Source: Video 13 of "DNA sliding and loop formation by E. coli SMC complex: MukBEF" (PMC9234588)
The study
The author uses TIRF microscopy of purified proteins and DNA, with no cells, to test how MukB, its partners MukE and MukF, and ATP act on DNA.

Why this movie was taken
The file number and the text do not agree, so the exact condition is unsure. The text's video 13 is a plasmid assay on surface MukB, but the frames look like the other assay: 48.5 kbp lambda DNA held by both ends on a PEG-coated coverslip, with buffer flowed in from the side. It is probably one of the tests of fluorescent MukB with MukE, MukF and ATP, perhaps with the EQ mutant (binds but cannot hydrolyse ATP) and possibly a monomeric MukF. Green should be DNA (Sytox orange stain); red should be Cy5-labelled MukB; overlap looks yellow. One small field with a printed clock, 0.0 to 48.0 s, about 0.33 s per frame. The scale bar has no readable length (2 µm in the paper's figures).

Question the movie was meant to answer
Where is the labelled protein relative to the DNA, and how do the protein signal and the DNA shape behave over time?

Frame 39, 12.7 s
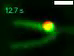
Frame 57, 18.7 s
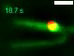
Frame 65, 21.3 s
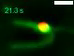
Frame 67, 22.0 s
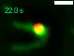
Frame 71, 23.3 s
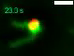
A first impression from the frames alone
A third branch on a doubly tethered DNA, about as dim as a single arm. Seen: in both extended states a strand runs from beside the MukB knot to the field edge. It draws back to a stub at frame 66 and grows out again over frames 105-107. Its brightness is close to that of the single longer arm. Established: an intact linear DNA held by both ends has no free end, so an extra branch must be a two-duplex loop, DNA exposed by a break, or a second molecule. Inference: single-duplex brightness does not favour a simple loop, so the knot may have captured another DNA in trans. That would be bridging between molecules and not loop formation. A loop lying higher in the TIRF layer, or blurred by waving, could look equally dim. The strand often looks wider than the arms late on, which keeps the loop possible.

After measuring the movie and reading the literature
Dim side branch is the paper's own loop
A faint strand that flow pulls from a protein-bound knot on one tethered DNA is real and moves with the knot, but the source paper already shows it and labels it a loop; it is dimmer than a loop should be, yet brightness in this movie cannot prove a second DNA.

The tests that would settle this, following the extended tip and calibrated photometry, cannot be run on this cropped and compressed movie. The duplex count that could be run leans against a loop.

The first reader saw a third strand leaving the MukB knot and asked whether it was too dim to be a loop. In this one molecule the strand is real: signal just beyond the knot is present in 66 of 66 extended frames and 0 of 69 retracted frames. It grows out with the knot in both outgrowths and collapses with it in the one full retraction, so it is not just a neighbour lying behind. There is, however, a neighbour that the reader missed: a DNA spot at the right edge that stays when the branch is gone and may supply up to half the light there.

The brightness claim holds against the long lower arm. Where neighbour light is least, the branch is 0.91 of that arm, rising to 1.22 at the contaminated edge. In mmc11, the author's loop with its tip in view is 1.6-1.7 times the brighter arm and 2.9 times the dimmer. So the branch is dim for a loop, and I lowered my estimate for that. It does not decide the matter: the two arms in mmc11 differ 1.7-fold, and the upper arm here brightens from 1.07 to 2.52 times the lower arm towards the knot. The paper itself warns that TIRF depth changes DNA brightness. A whole-molecule signal budget exceeded one lambda DNA, but so did the control.

I favour a cis loop lying partly higher above the glass (about 70%, inference), with capture of a second DNA in trans at about 14%. No strand joins knot and edge spot in any of 69 retracted frames, so a trans partner would need a free end or another anchor.

The paper already names the branch. Fig 3E shows this same molecule before and after high flow with a red arrow labelled 'loop', and text and legend 11 agree. This makes mmc13 Video S11. I found no mention of trans capture. Second-DNA capture is known for condensin on tethered lambda DNA (PMC10842940) and for cohesin (PMC6881171), so even that reading would be a new case of a known kind.

Separately, the files that should be dimeric-MukF S10 and MonoMukF S12 are one recording, matched in 61 of 61 frames. The published monomeric-MukF movie therefore cannot serve as a negative control here.

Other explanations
1. A second DNA held in trans, about 14%. For: near-single-duplex signal; a signal budget of 190-225 px of lower-arm equivalent (about 18-24 um) exceeds one lambda DNA. Against: the loop control exceeds it too (195-334 px), so this does not discriminate; in retracted frames a strand between knot and edge spot was seen in 0 of 69 (largest contrast 1.7 grey levels), so a partner needs a free end or an anchor elsewhere, unless slack DNA left the TIRF layer; excess DNA was washed out.
2. A single duplex end from a break or lost tether, about 8%. For: brightness; laser breaks are reported in the other assay. Against: both arms stay anchored at left throughout, so the knot would have to hold the broken pieces; a stub is present from frame 1.
3. Unrelated neighbour as the whole branch, about 4%. Against: 66 of 66 versus 0 of 69 frames at x 62-65 and growth with the knot. A neighbour does add light beyond about x 68.
4. Other mixtures (plectoneme, several loops), about 4%.
5. Compression or display artefact for the branch's existence, below 1%: two separate periods and the published figure. These do limit photometry.

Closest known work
PMC9234588 (source, opened): same molecule and same branch, called a loop. Left over: its low brightness and the untested trans alternative.
PMC10842940 (opened, passages): nearest for the trans reading. Condensin on tethered 48.5 kb lambda DNA in a flow cell captures a second, labelled double-stranded DNA; condensin co-diffused with it in 20 of 20 events. Same: SMC complex, tethered lambda, second duplex. Differs: fission yeast condensin, second DNA supplied and labelled.
PMC6881171 (opened, passages): cohesin bridges two Sytox-Orange-stained lambda DNAs in 8 of 10 cases; half of a broken DNA2 hangs from the bridge. Differs: yeast cohesin, bridging needs its ATPase.
PMC8934648 (opened, passages): MukB dimers proposed to stabilise large loops; biochemistry.
PMC8669397 (abstract only): MukBEF cryo-EM with two duplexes read as arms of one loop. PMC4725763 (abstract only): B. subtilis SMC clusters condense flow-stretched DNA.

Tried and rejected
Duplex counting from arm ratios: points to fewer than two duplexes, but in the control two presumed single arms differ 1.7-fold. Whole-molecule signal budget: the control exceeds one lambda as well. Gaussian repair of the clipped knot: fitted from wings, not relied on; total signal was conserved in mmc11 (169,000 and 166,000) but not in the main movie, so clipping remains possible there. First mmc12/mmc14 alignment used too small a search range. First script failed on a missing module. Area at x 64-66 in averaged frames was biased by the lower arm's bend. My first draft counted two retractions and one regrowth; the correct count is one full retraction and two outgrowths.

